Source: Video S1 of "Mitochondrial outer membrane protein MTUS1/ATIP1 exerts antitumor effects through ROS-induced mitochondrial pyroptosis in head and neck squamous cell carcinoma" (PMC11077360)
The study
The authors raise or lower the level of MTUS1/ATIP1, the product of a candidate tumour suppressor gene, in human head and neck squamous cell carcinoma (HNSCC) cell lines, and examine where the protein sits and what it does to mitochondria, cell survival and tumour growth.

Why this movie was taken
It is the control for a comparison of mitochondrial movement in living cells; a companion movie (Video S2) shows cells overexpressing MTUS1/ATIP1. The cells here are control HNSCC cells, without MTUS1/ATIP1 overexpression; the exact line (SCC9, SCC15, SCC25 or HSC3) is not stated for this movie. Mitochondria are labelled with the live dye MitoTracker Red (red); nothing else is labelled. Single panel, time-lapse confocal imaging (Zeiss LSM880), 50 frames. Scale bar 10 µm. The frame interval and total duration are not stated, and no clock is printed.

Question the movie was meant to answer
How are mitochondria arranged in a control cell, and how, if at all, do individual mitochondria move over time?

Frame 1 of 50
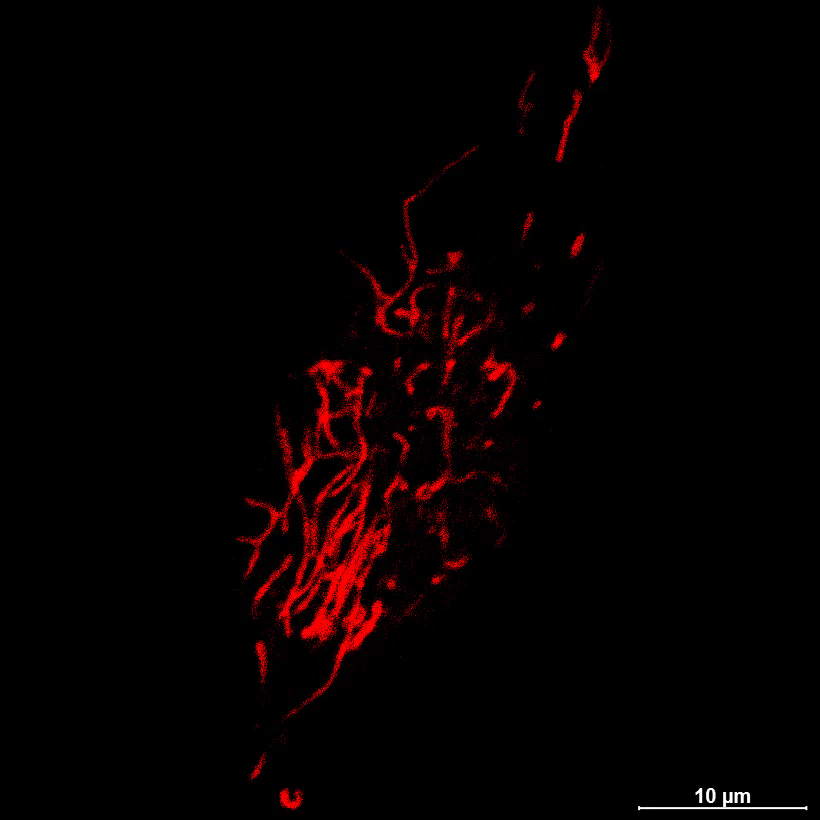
This is one living, control HNSCC cell seen only through its mitochondria. MitoTracker Red enters them largely by drawing on the voltage across the inner membrane, so the bright staining suggests they are energised, though it does not measure that voltage. In mammalian cells, kinesin and dynein haul mitochondria along microtubules through Miro/TRAK adaptors, actin and other contacts tether them, and mitofusins and OPA1 fuse what DRP1 divides. The movie asks how much of this movement and remodelling occurs at normal MTUS1/ATIP1 levels, as the baseline for the overexpressing cell.

At the start, the cell holds a mostly tubular, partly branched network, spread over about 50 µm from end to end. Its mitochondria crowd along one flank as nearly parallel tubules, probably following microtubules along the cell's long axis. Beside them lies a sparser, hazier region with short pieces, perhaps where the nucleus displaces mitochondria from this optical plane. Thin tubules, one roughly 10 µm long, reach toward both ends, and separate mitochondria lie in line in one extension, as if on shared tracks. At the opposite tip a single mitochondrion curls into an open horseshoe, with a slim rod beside it. Some apparent fragments may be tubules leaving the thin confocal section, so a single frame cannot establish fission, and motion remains to be seen.

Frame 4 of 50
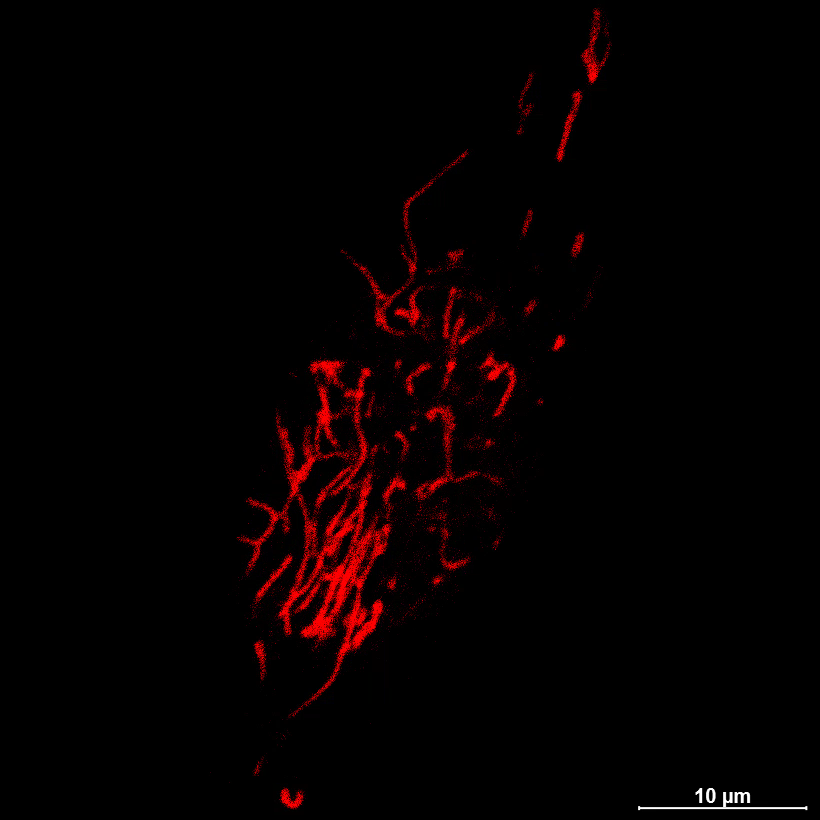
The cell largely holds its mitochondria in place over these frames. The dense bundle of parallel tubules keeps its branches, and the rods lined up in the extension stay within a fraction of a micrometre of where they began, so none makes a directed run. Tethering to microtubules, actin or ER, or motors that are idle or opposed, could explain this, though with no known frame interval I cannot call it slow.

The clearest change is at the free end of the long thin tubule, which draws back by roughly half a micrometre while its base stays anchored. A dynein pull or relaxing tension could do this, as could the tip dipping out of the section. In the sparse region, two pieces now read as one continuous hook while the surrounding haze thins; a small focus or depth shift explains this at least as well as fusion. The slim rod beside the horseshoe at the far tip fades almost where it lies, while the horseshoe itself stays bright. That fits the rod sinking below the section better than travelling away, although a local loss of dye cannot be excluded.

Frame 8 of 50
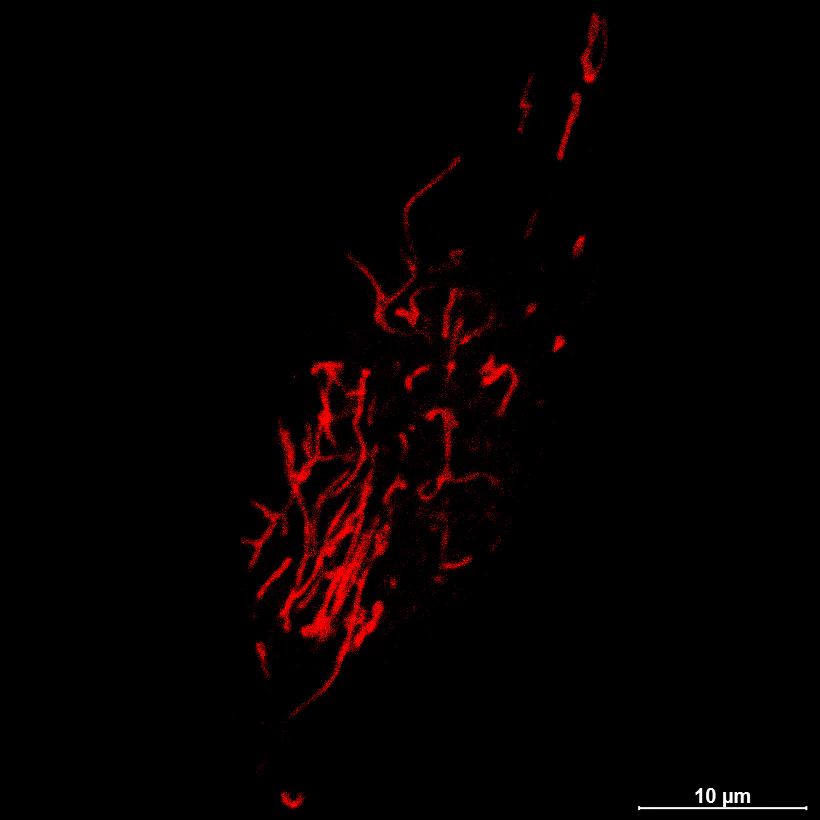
The cell's network still keeps its plan, but free ends are being drawn inward around a stable core. The long thin tubule pulls back by a further half micrometre or so along its own line, its bend and base fixed. The tip of the shorter tubule beside it and the branched tubule at the flank shift inward by a few tenths of a micrometre. Because these neighbours share a direction, slight withdrawal of the cell edge or cytoskeletal tension may explain them as well as dynein pulling on each one. No rod runs along the extension.

In the sparse region, one end of a branched tubule now resolves as a small open curl, about a micrometre across, while its junction stays put. The end may be bending, or its shape may simply be clearer in this plane. The upright limb of the J-shaped tubule below it thins, as do several faint pieces. This looks more like drift out of the section or dye fading than fission.

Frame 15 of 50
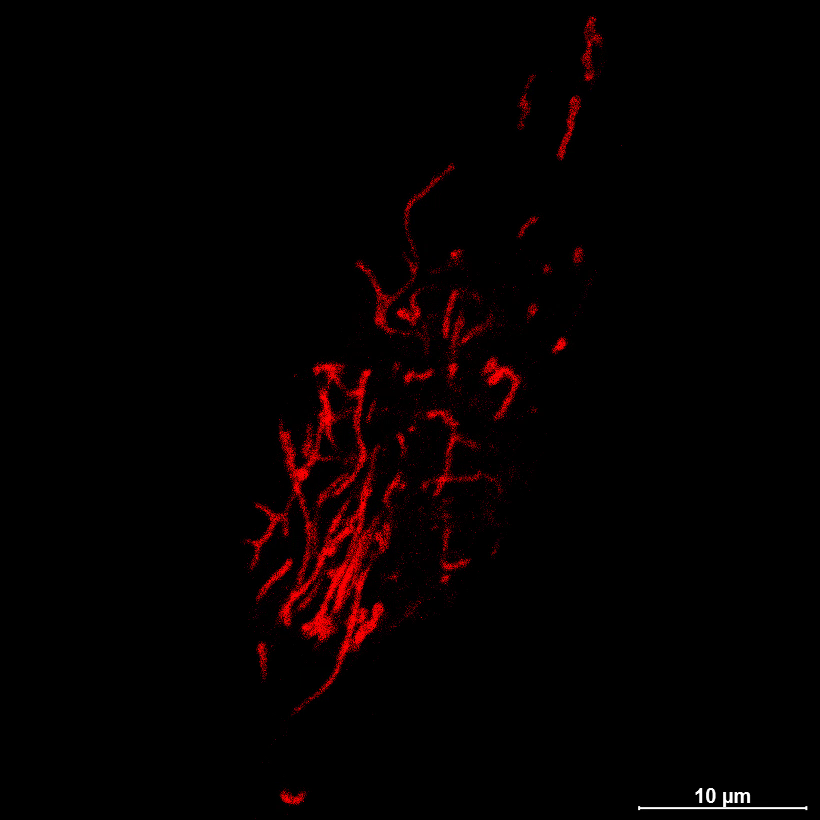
The cell keeps its dense bundle in place while loose mitochondrial ends withdraw and bend around fixed junctions. The long thin tubule draws back another half micrometre or so, and its shorter neighbour by about 0.7 µm, with their shared base still. The rods farther out in the extension barely shift along it, so uniform withdrawal of the whole extension is unlikely. Local cytoskeletal tension or dynein pulling probably contributes.

Peripheral mitochondria also change shape without travelling: the slender loop at the far end of the extension loses its thinner limb and narrows into a knobbly rod, and a small arc in the sparse region straightens and turns. The curl on the branched tubule persists, then gives way to a short stub, while a side spur appears on the stem. Bending or tilt through the section could explain both, so the spur is not proof of branching or fusion. The J-shaped tubule's upright limb is clearer again, which favours movement through the section over the dye fading I suggested earlier.

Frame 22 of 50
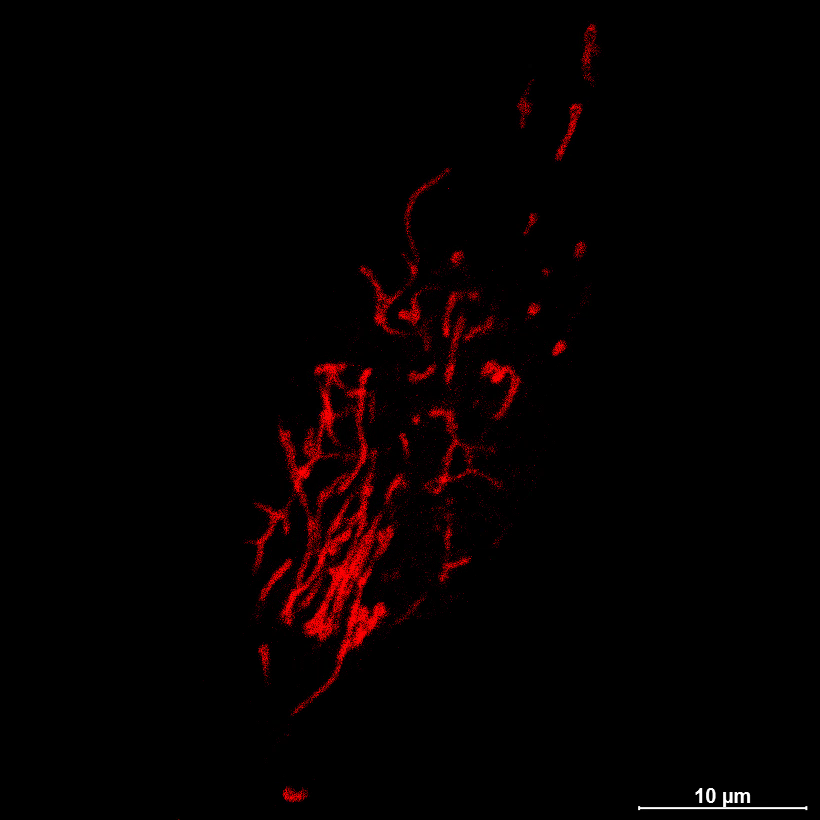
The cell now appears to be joining mitochondrial branches into a loop. In the sparse region, the spur I was cautious about bends down at frame 17 and meets the side arm of the same tubule, closing a small triangle by frame 18 that persists through frame 22. The arm, nearly straight before, is now kinked toward the new contact, suggesting a mechanical link rather than simple overlap. Motor pulling or membrane tension probably brought them together, and mitofusin/OPA1-mediated fusion may have followed. However, only mixing of contents would prove fusion, and a limb rising into the section could mimic part of this.

The dense bundle stays put. The long thin tubule and its neighbour withdraw only about 0.3–0.4 µm more. Outer rods in the extension now draw in their distal ends by roughly 0.4–0.5 µm, one with its inner end fixed, while a nearby small mitochondrion shifts slightly outward. The pull is therefore local and mixed, with still no long directed run.

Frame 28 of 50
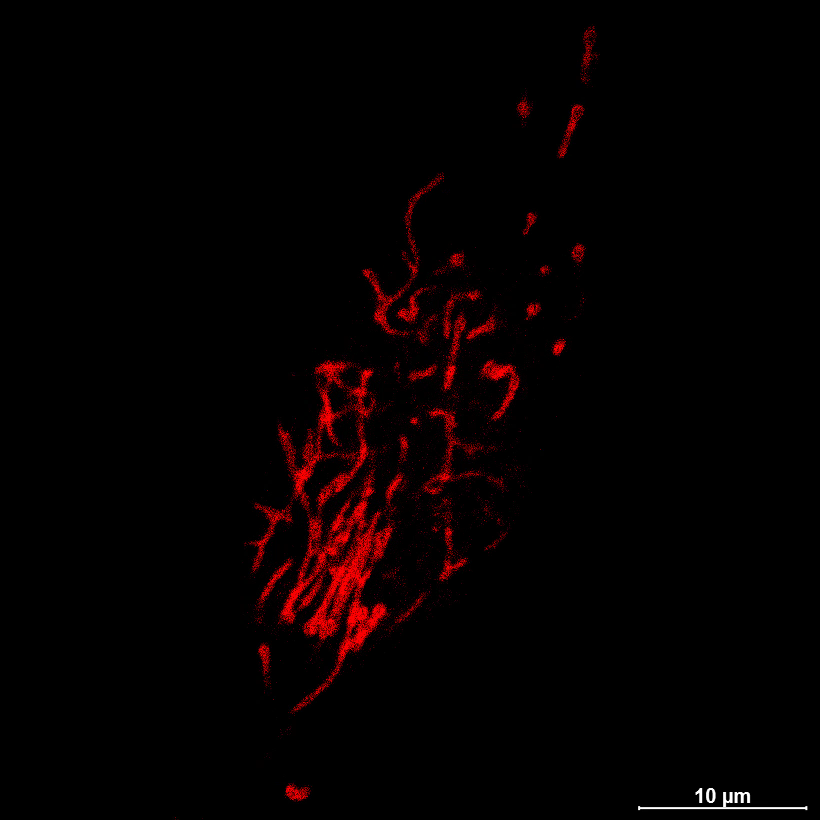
The cell undoes the apparent mitochondrial loop, so the contact described at frame 22 looks transient and my suggestion of fusion there is weakened. The spur lets go of the side arm at frame 23 and by frame 28 lies roughly straight out from the stem, while the arm loses its kink and relaxes into a smooth arc. The kink disappearing with the contact fits a brief mechanical link that let go, perhaps tethering or an incomplete fusion. Fission at the junction is possible too, as is a limb tilting through the section. The curl at the arm's inner end opens again.

The dense bundle keeps its layout. The long thin tubule withdraws about another 0.5 µm and its neighbour 0.2 µm. Both have also thickened since frame 8, by roughly a fifth to a third, while the nearby flank rod has changed width very little, so they are probably shortening into themselves rather than slipping out of the section. In the extension, the faintest mitochondrion compacts most: it goes from a 3 µm thread to a knob under 2 µm long, losing its outer thread with no long run.

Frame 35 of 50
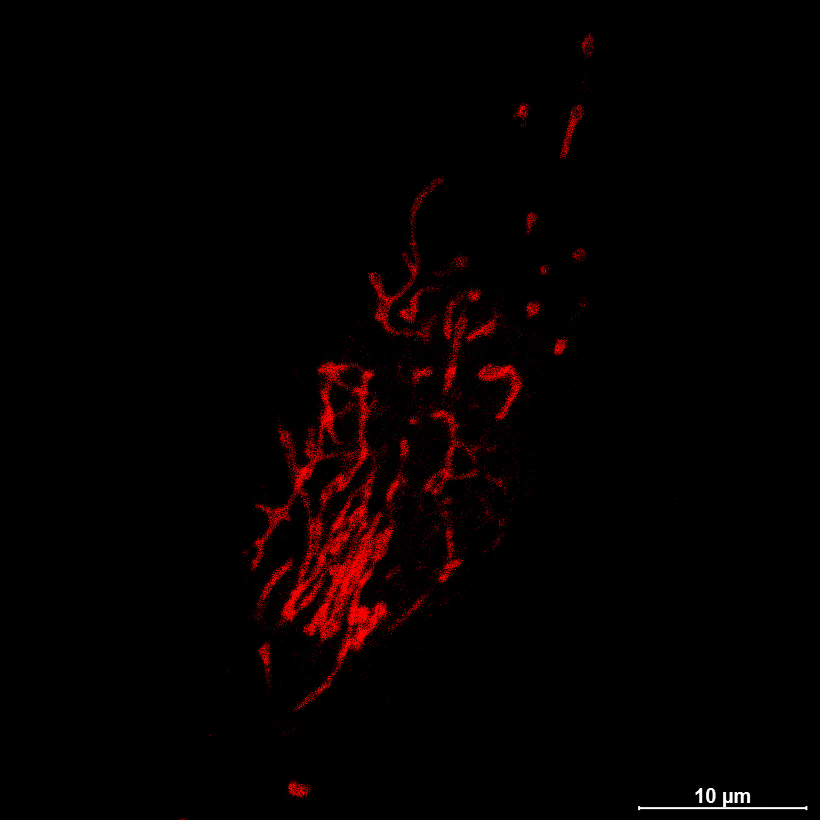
The cell rebuilds the contact between the spur and side arm while the arm itself comes apart. A faint limb descends from the spur from about frame 31 and by frame 34 reaches the arm, enclosing a small triangle. The return at nearly the same site fits repeated tethering, or brief fusion and release, more than chance overlap, though the join is much fainter than at frame 22 and a tubule tilting through the section could still mimic it. From about frame 31 the arm also thins just beyond the contact, and by frame 35 the gap is almost empty while the outer piece is still visible. General fading cannot empty only the gap, so this is either fission or a short stretch dipping out of plane.

The dense bundle stays fixed. The long thin tubule's bend relaxes and its tip retreats only about 0.2–0.3 µm, while its neighbour draws in about 0.4 µm and thickens further, as expected of a tubule that is contracting. The outermost rod shortens to roughly half its length or less, with a faint trace beyond its inner end, so it is probably tilting out of plane, although rounding up could contribute. No mitochondrion makes a long run.

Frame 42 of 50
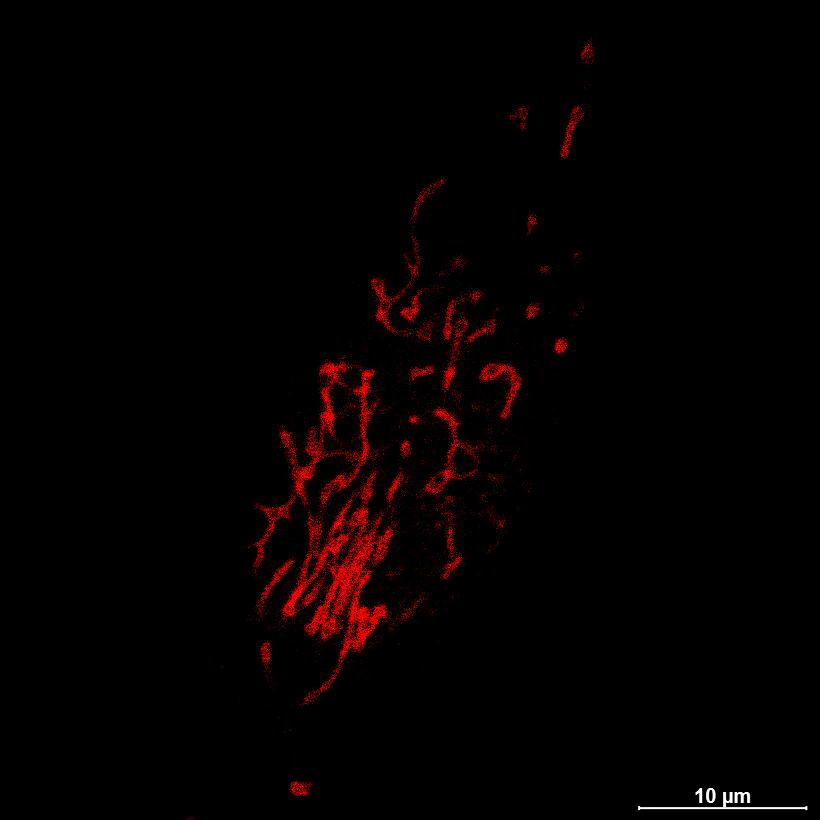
The cell keeps the spur and side arm in contact through these frames, so this second meeting lasts longer than the first, although the bridging limb stays thin. By frame 42 the enclosed space has rounded from a triangle into a ring about 1.5 µm across, which suggests bending or easing tension along the limbs. Beyond the contact the arm's outer piece stays separated by a clear gap. The inner arm therefore now ends at the spur, as if the branches had exchanged partners. Tethering or fusion at the contact with fission beyond it would do this, but tilt through the section remains possible and neither event is proven.

The long thin tubule has almost stopped withdrawing, whereas its shorter neighbour draws in another 0.4 µm or so and is now clearly thicker than at the start. Their pulls are therefore at least partly independent, which weakens my idea of one shared tension. The tail tubule at the opposite pole also retracts about 0.5 µm, and the outermost mitochondrion in the extension shifts inward slightly less. Opposite ends both moving toward the cell centre argues against stage drift and fits dynein pulling, cytoskeletal contraction or shortening of each tubule. The dense bundle holds its layout, still without a long run.

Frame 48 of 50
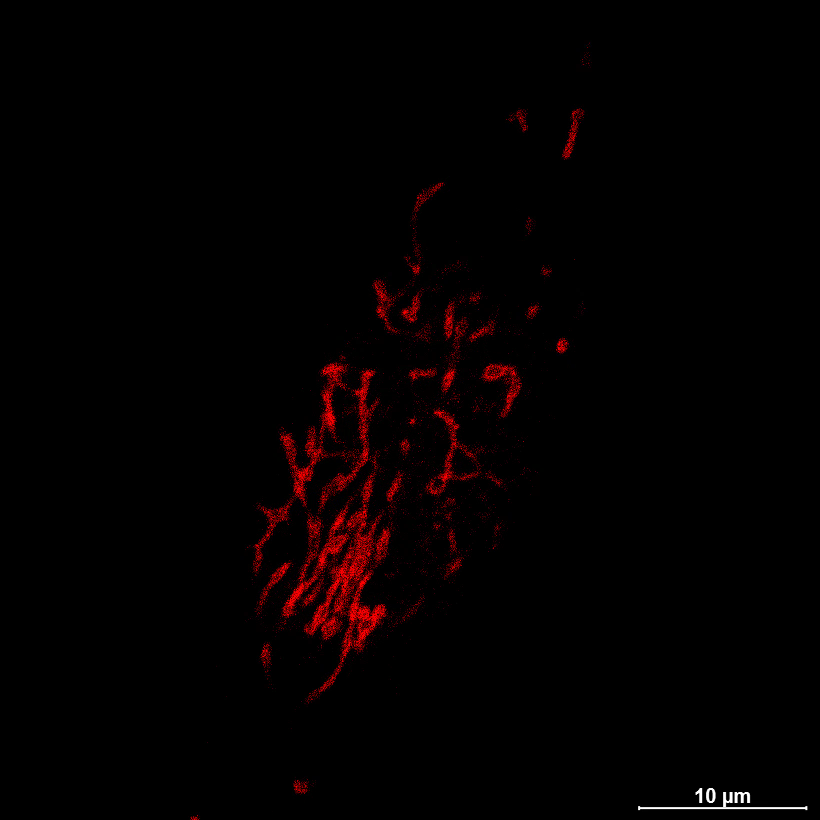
The cell loosens the contact between spur and side arm and then restores it, so this contact keeps switching rather than maturing into a stable junction. The bridging limb thins from frame 43, is faintest at frame 45 and stays weak through frame 47, with the arm lying almost straight. At frame 48 it is suddenly clearer and encloses a triangle again, and the arm is kinked at the contact, as at frame 22. The kink returning with the contact favours a mechanical link, probably tethering or brief fusion, though tilt through the section remains possible. The arm's outer piece, apart through frame 47, begins to reconnect past the contact in the same frame. Re-fusion could do this, but both joins sharpening together also fits a tubule rising into the section, which weakens the case for fission.

Inward withdrawal slows: the long thin tubule's tip and the tail tubule each shift only about 0.3 µm. The outermost mitochondrion fades almost where it sits, and the long tubule's base and the J-shaped tubule's limb dim too. The extension has dimmed more than the bundle, which uniform bleaching would not produce, so its mitochondria are probably leaving the section, although local loss of membrane potential is also possible. The dense bundle stays anchored.

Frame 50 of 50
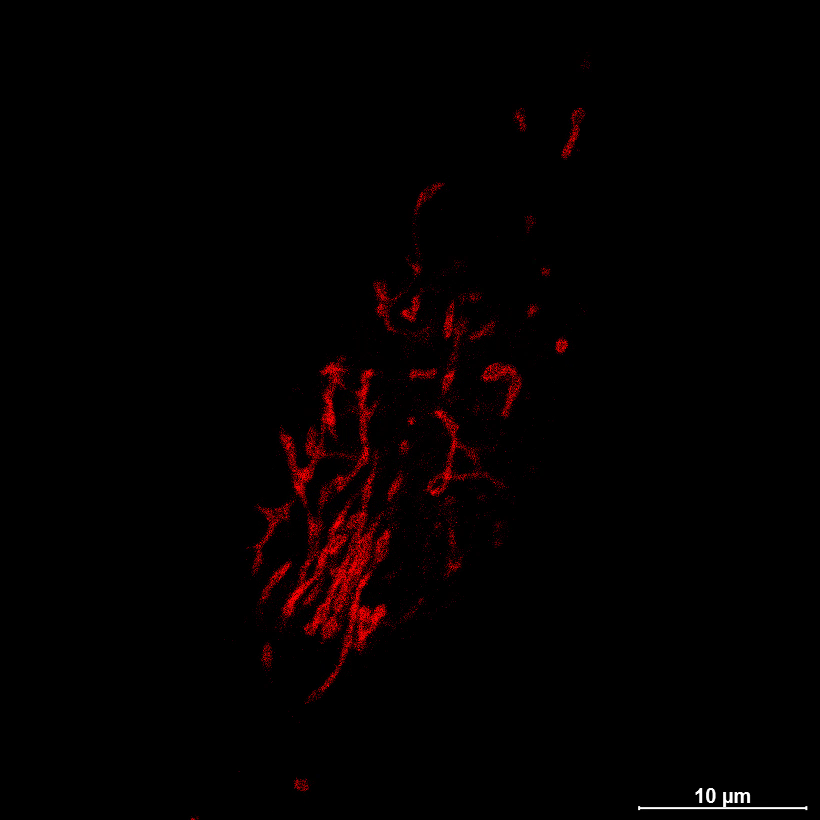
The cell keeps the spur and side arm joined to the end: the limb that returned at frame 48 dims slightly but still reaches the arm at frame 50. The arm now runs on continuously into its outer part, so the break beyond the contact has closed, and it lies flatter than at frame 48. The contact can therefore persist without an obvious kink, which makes the kink a less reliable sign of a pull. Re-fusion or a tubule levelling into the section could each explain the closed gap. The tips of the long thin tubule and the tail tubule now hold still, so inward withdrawal has stopped for now. The rod in the extension keeps a rounded, pale-centred end on a narrower neck, probably a curl; no division is seen.

Across the movie, this control cell keeps its mitochondria mostly anchored. The dense bundle shifts by only about a quarter of a micrometre, free ends shorten by fractions of a micrometre at a time and several of these tubules thicken, and branches bend, touch and part repeatedly, but none makes a long run. Without a frame interval, speeds cannot be given, and any effect of MTUS1/ATIP1 needs the companion movie.

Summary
This control HNSCC cell keeps most of its mitochondria anchored in a polarised network and lets mainly their free ends move. At frame 1, parallel tubules crowd one flank, thin tubules reach toward both poles, and separate mitochondria line up in one extension. The bundle keeps its layout through frame 50, shifting by only about a quarter of a micrometre, probably held by microtubules, actin or ER contacts.

Free ends draw inward in small steps. The long thin tubule and its shorter neighbour each lose roughly 2.5–3 µm of reach, the long one mostly by frame 28 and the neighbour until about frame 42. The opposite tail tubule draws in about 1.5 µm, mostly after frame 28. The neighbour, the tail tubule and a rod in the extension also thicken (the neighbour from about 0.3 to 0.5 µm), while tubules that keep their length do not. Shortening of the tubules themselves is therefore likely; dynein pulling or cytoskeletal tension may add to it.

In the sparse region, a spur and side arm meet (frames 18–22), part (23–31), meet again more faintly (34–43), loosen (44–47) and rejoin (48–50). The arm's outer part separates beyond the contact from about frame 31 to 47, then reconnects. Fusion and fission remain unproven. The network dims overall, most in the extension, with a slight recovery near frame 28, so uniform bleaching alone does not explain it; focus drift and falling membrane potential cannot be separated.

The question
The movie answers this partly. Frame 1 clearly shows the arrangement in this optical plane: a mostly tubular, branched network, dense on one flank, with isolated pieces in the extension. Frames 1, 8, 28, 42 and 50 show that individual mitochondria move little. The bundle persists, ends retract and branches bend, but no mitochondrion makes a long directed run. Frames 22, 28, 42, 45 and 48 show the reversible contact. Rates cannot be given without a frame interval, and movement in depth is invisible. One cell cannot represent the line, and whether MTUS1/ATIP1 alters movement requires Video S2, with matched timing and more cells.

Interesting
First, one pair of branches repeatedly touches and parts, often with the arm kinking during contact, while the arm breaks and heals just beyond it. This could be tethering or paired fusion and fission, which is common in HeLa cells (PMC3359327); I am moderately sure of a mechanical link and unsure of fusion or fission. Matrix photoactivation would test content mixing, and three-dimensional imaging would exclude tilt.

Second, ends at both poles withdraw while the bundle stays put, suggesting different anchoring of ends and core. I am fairly sure of the withdrawal but not its cause. Co-imaging microtubules and the cell edge, with dynein or myosin II inhibition, would separate motor pulling from contraction.

Third, peripheral mitochondria become shorter, thicker and more compact: the horseshoe at the far tip collapses into a spot, a 3.7 µm thread in the extension shrinks to about 1.5 µm, and several ends look knobbed by frame 28. This may be mild light stress, which would complicate the baseline. Laser excitation of red mitochondrial dyes beads the mitochondria of fission-restricted fibroblasts (PMC11853634), a different cell type. Confidence in the compaction is good, but in light stress it is low, since tilt and fading could contribute. Varying laser dose, and using a potential-independent matrix marker alongside TMRM, would test it.

